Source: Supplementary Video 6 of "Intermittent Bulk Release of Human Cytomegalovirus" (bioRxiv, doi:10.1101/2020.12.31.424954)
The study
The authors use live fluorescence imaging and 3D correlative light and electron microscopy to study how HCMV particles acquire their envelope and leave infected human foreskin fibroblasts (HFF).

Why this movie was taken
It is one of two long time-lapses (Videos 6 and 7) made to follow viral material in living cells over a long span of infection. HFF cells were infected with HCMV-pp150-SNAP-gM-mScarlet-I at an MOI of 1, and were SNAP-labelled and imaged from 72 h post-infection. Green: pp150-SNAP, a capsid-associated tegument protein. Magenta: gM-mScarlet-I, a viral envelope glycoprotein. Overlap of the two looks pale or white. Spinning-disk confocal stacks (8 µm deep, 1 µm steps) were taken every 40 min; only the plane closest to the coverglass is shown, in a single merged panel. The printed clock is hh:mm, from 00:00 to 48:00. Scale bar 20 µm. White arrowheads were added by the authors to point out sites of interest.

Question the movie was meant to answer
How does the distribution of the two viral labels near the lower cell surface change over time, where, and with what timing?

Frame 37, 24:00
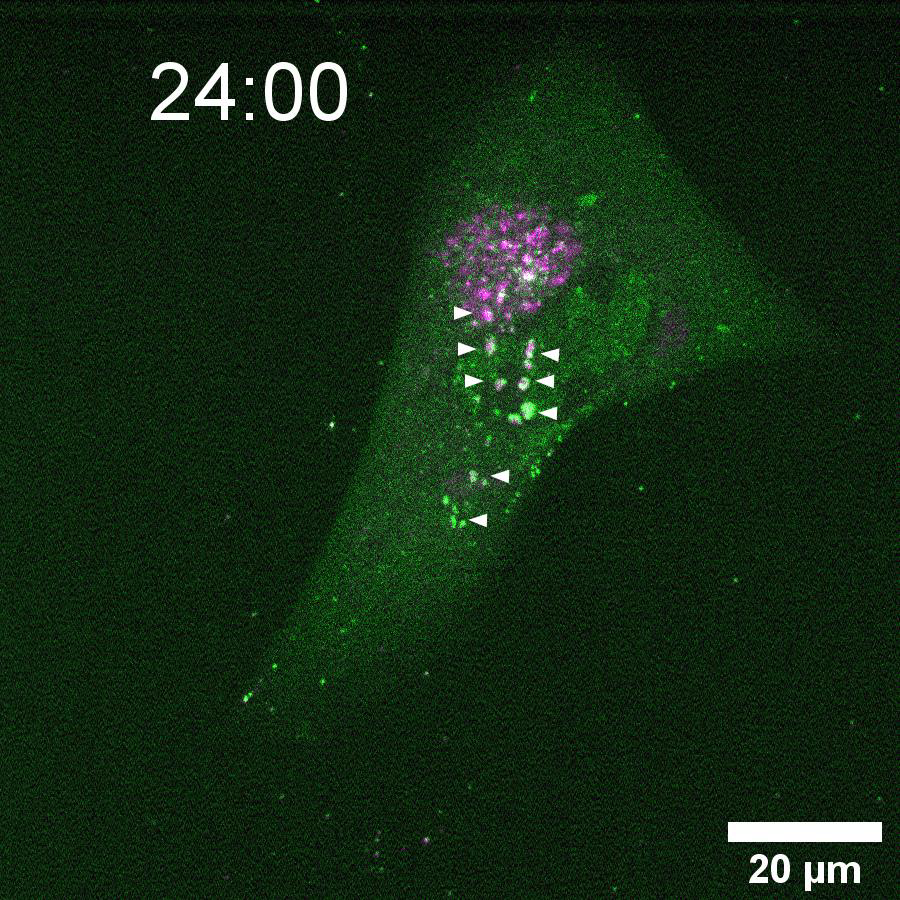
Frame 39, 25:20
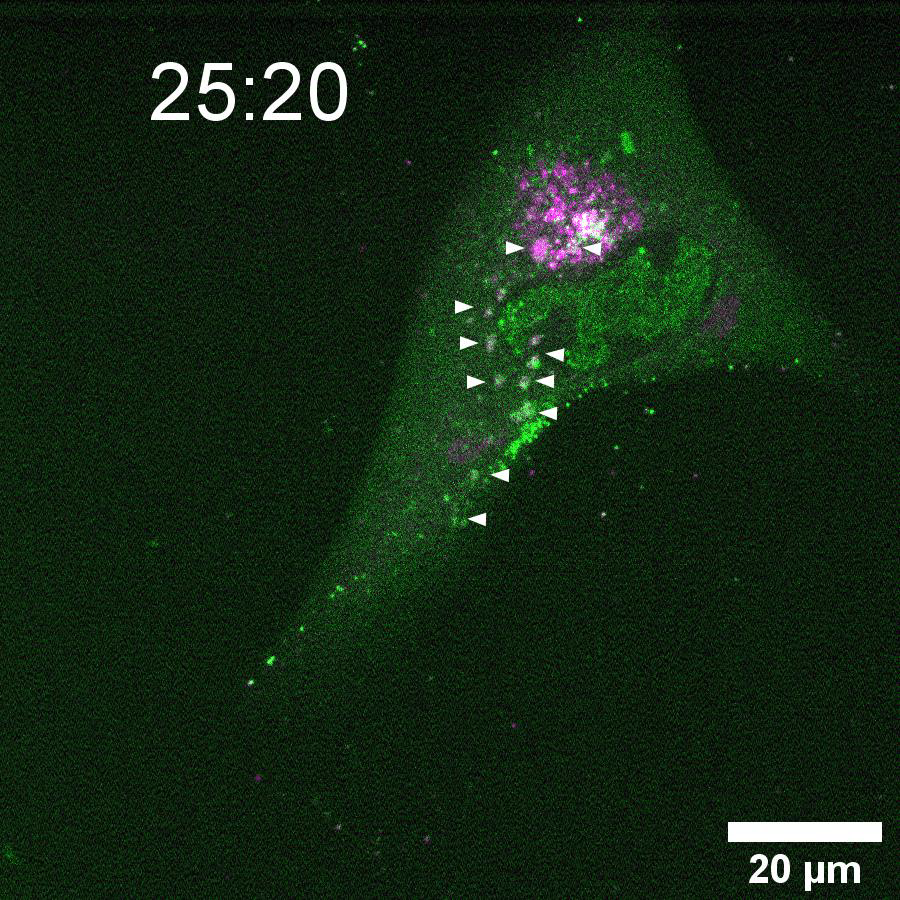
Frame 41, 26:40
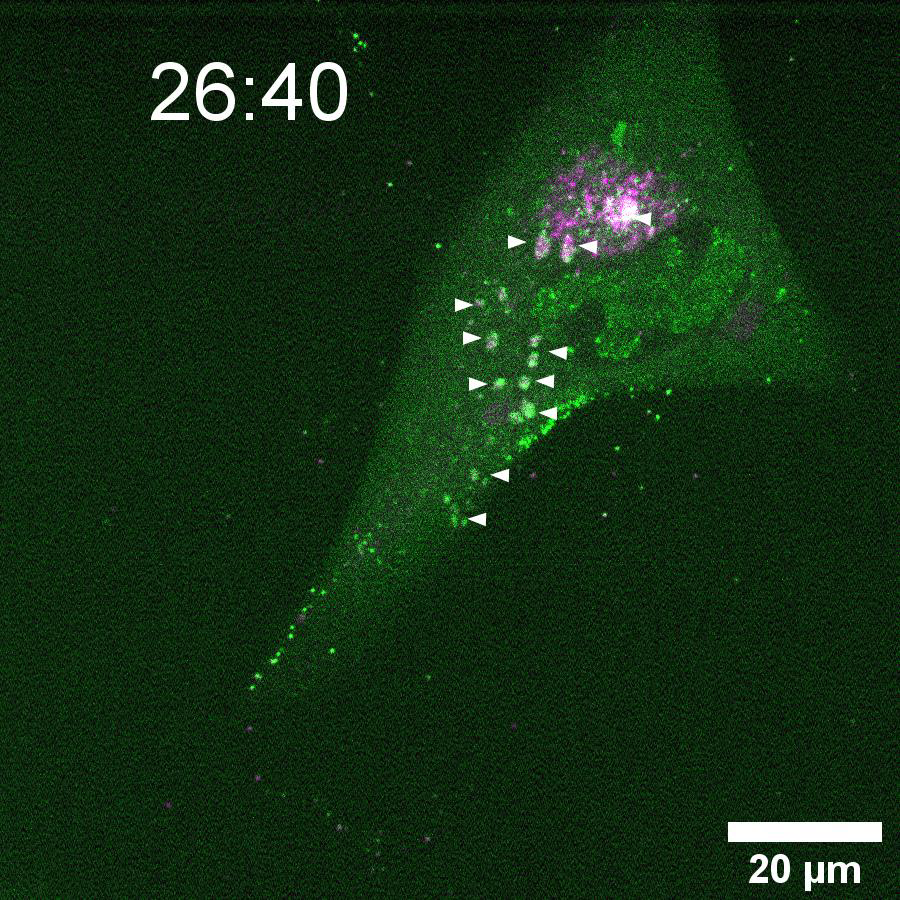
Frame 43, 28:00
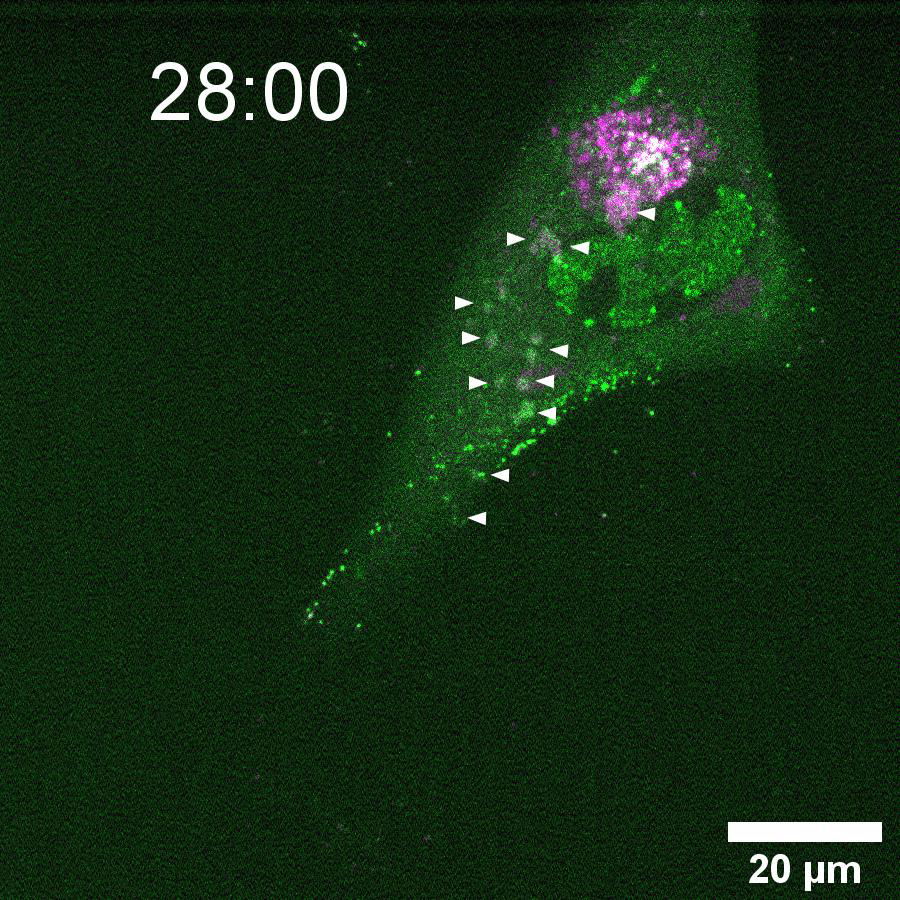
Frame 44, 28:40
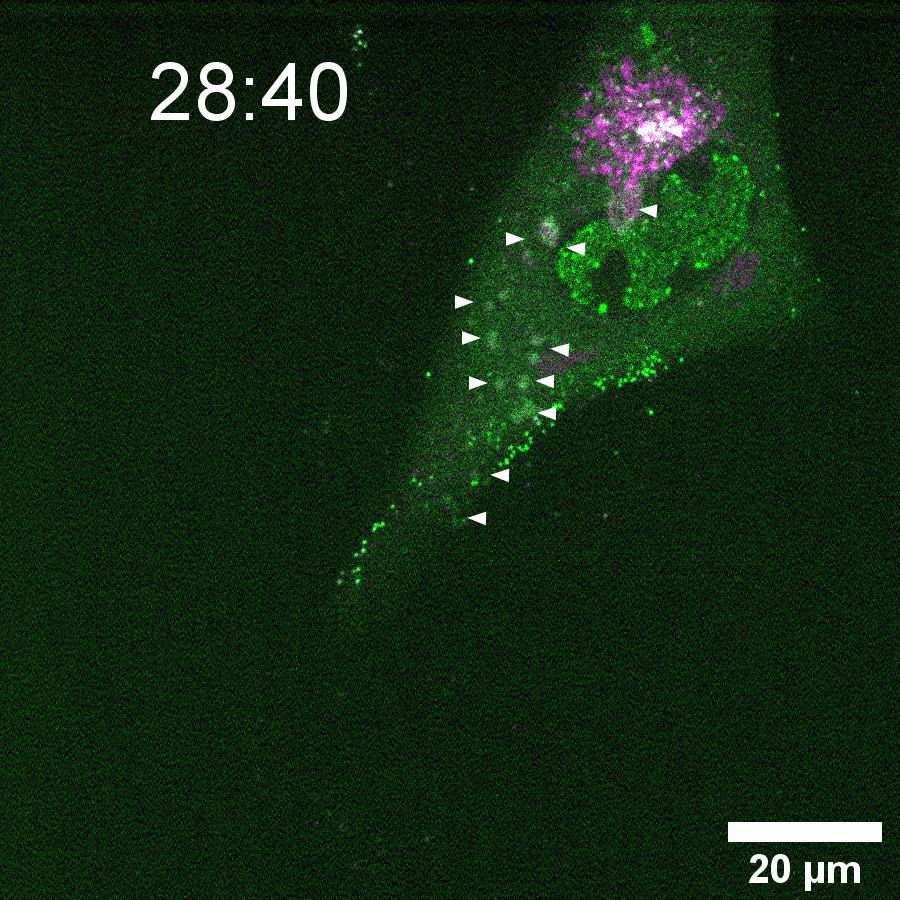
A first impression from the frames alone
Two kinds of deposit: small pp150-rich ones mostly resist cell retraction, large gM-rich ones do not. Seen: early bodies are compact (about 1-3 µm), become pp150-dominant, and most hold place when the rear passes over them. Later bodies are larger (4-5 µm at 26:40, about 11 µm at 31:20, about 15 µm at 32:00), paler, more even in texture and joined to the compartment by a neck or strand. The 11 µm one loses about four-fifths of both labels in one interval at 34:00. The change in size and behaviour along one trail is not explained. Inference: the late bodies may be lobes of the assembly compartment itself, still inside the cell or only partly emptied, while the early ones were discharged and had hours to bind the substrate. Age alone could also explain it, because the large ones were only about 2-6 h old when the edge arrived.

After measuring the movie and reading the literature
Large virus piles mostly lost under retracting cell
In one filmed cell, the two largest of eleven piles of cytomegalovirus lost about three-quarters or more of their signal when the cell edge swept over them, while five of nine small piles kept most of theirs; big and small piles changed colour alike with age, so they do not look like two different kinds.

Not testable here: whether the large bodies were already outside the cell, how deep they were, and whether size or the speed of the edge decided their fate. All results come from one cell.

An infected fibroblast migrates up the field and leaves eleven measurable double-labelled deposits. The first reader saw two kinds: small pp150-rich ones that resist the retracting rear, and large gM-rich ones that do not and may be lobes of the assembly compartment.

The fate of the large bodies is real, 2 of 2: they keep 18% and 8% of gM and 24% and 15% of pp150, with gM at 9-28% under other settings. Both were lost in a single fast retraction. Of nine small bodies, five keep over 60% of both labels, D4a and D4b lose half or more, D8 loses nearly everything, and D5 cannot be settled. D8 was about 10 h old when exposed, so age alone does not protect a deposit.

The colour classes do not hold. The two large bodies and the three small ones with usable start times begin gM-rich and become greener; at equal age their gM/pp150 ratios are similar (0.84-1.02 at 4 h, 0.70-0.84 at 6 h). The test is weaker for L2, whose later values are those of its residue; while still intact it lay at or slightly above the small ones. Video 7 shows a fall in four of four regions, two not steadily.

The lobe reading is disfavoured for L1, which stays within 1 px net in the dish for over three hours while the compartment moves about 11 um. For L2 the same evidence covers only 80 minutes. Punctate footprints remain at both sites. The paper's volume EM shows deep particle-filled pockets at the substrate, and fixed untreated cells have broad gM-rich lower-surface patches the authors call EVAs.

The best account is one kind of deposit over a range of sizes, with the layer on the glass staying and the bulk being peeled or carried off. Seen: loss, footprints, a rim positive for both labels. Untested: depth as the cause, and where the lost material went; the rim does not account for it.

The source paper reports that deposits are often left behind and that release bodies vary in size. No text passage or figure opened reports that this movie's largest deposits are mostly lost, or the slow colour change. This is a modest qualification, from one cell, of a known phenomenon. Next: the original stacks, retained fraction against deposit height and edge speed in many cells.

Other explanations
(1) Lobes of the assembly compartment still in the cell (first reader), about 15%. For: neck at frames 44-46, label lost as the cell contracts, no accessibility test. Against: L1 fixed in the dish and unlinked by 48-51, footprints left; for L2 the evidence covers only 80 min. An unopened body anchored to the lower membrane is not excluded. (2) Age or bonding time alone, under 10%. For: L1 about 6 h and L2 about 3 h old when swept. Against: 1 body, D8, about 10 h old when exposed and about 15 h when lost, kept almost nothing; D3, about 9-10 h, kept most. (3) How the edge passed, about 15% as the main cause and probably a contributor: L1 and L2 share one fast event, D8 was dragged by a strip margin. Not separable here. (4) Focus or bleaching, under 5%: D2 and D3 do not drop at frames 52-53. Size v gM kept: Spearman -0.70, p=0.036, n=9 bodies from one cell (without D4a and D7, not recomputed; uses the low D5 value); within the seven small ones -0.46, p=0.29, so size is not shown to matter among small deposits.

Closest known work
Nearest, opened: PMC9352052, the published source paper. Same deposits and the left-behind statement. Left as new: in one cell, the two largest deposits were mostly lost on retraction, and the slow gM/pp150 fall at similar rates in large and small ones. PMC12510583 (opened): virus-induced migrasomes; virus left by moving cells, but 0.5-3 um vesicles on retraction fibres, not deposits under the cell. Not opened, abstracts only: PMC3726685, HIV compartments with transient surface connections; PMC6940367, cells pulling substrate-bound reovirus with force.

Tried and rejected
Automatic arrowhead detection failed; boxes set by hand. The looser-background table was cut off and replaced by checks. The 'debris' box held no signal, so old deposits served as focus control. The gM budget for the rim could not be closed. The fixed-threshold recheck picked up noise in faint D5. Nuclear tracking matched well in only 1 of 3 intervals. My first version said both large bodies were tracked over frames 46-51 and that the compartment moved 12 um; L2 was tracked over 49-51 only and the summed figure is about 11 um. D4a and D7 were missing from it and are now measured.

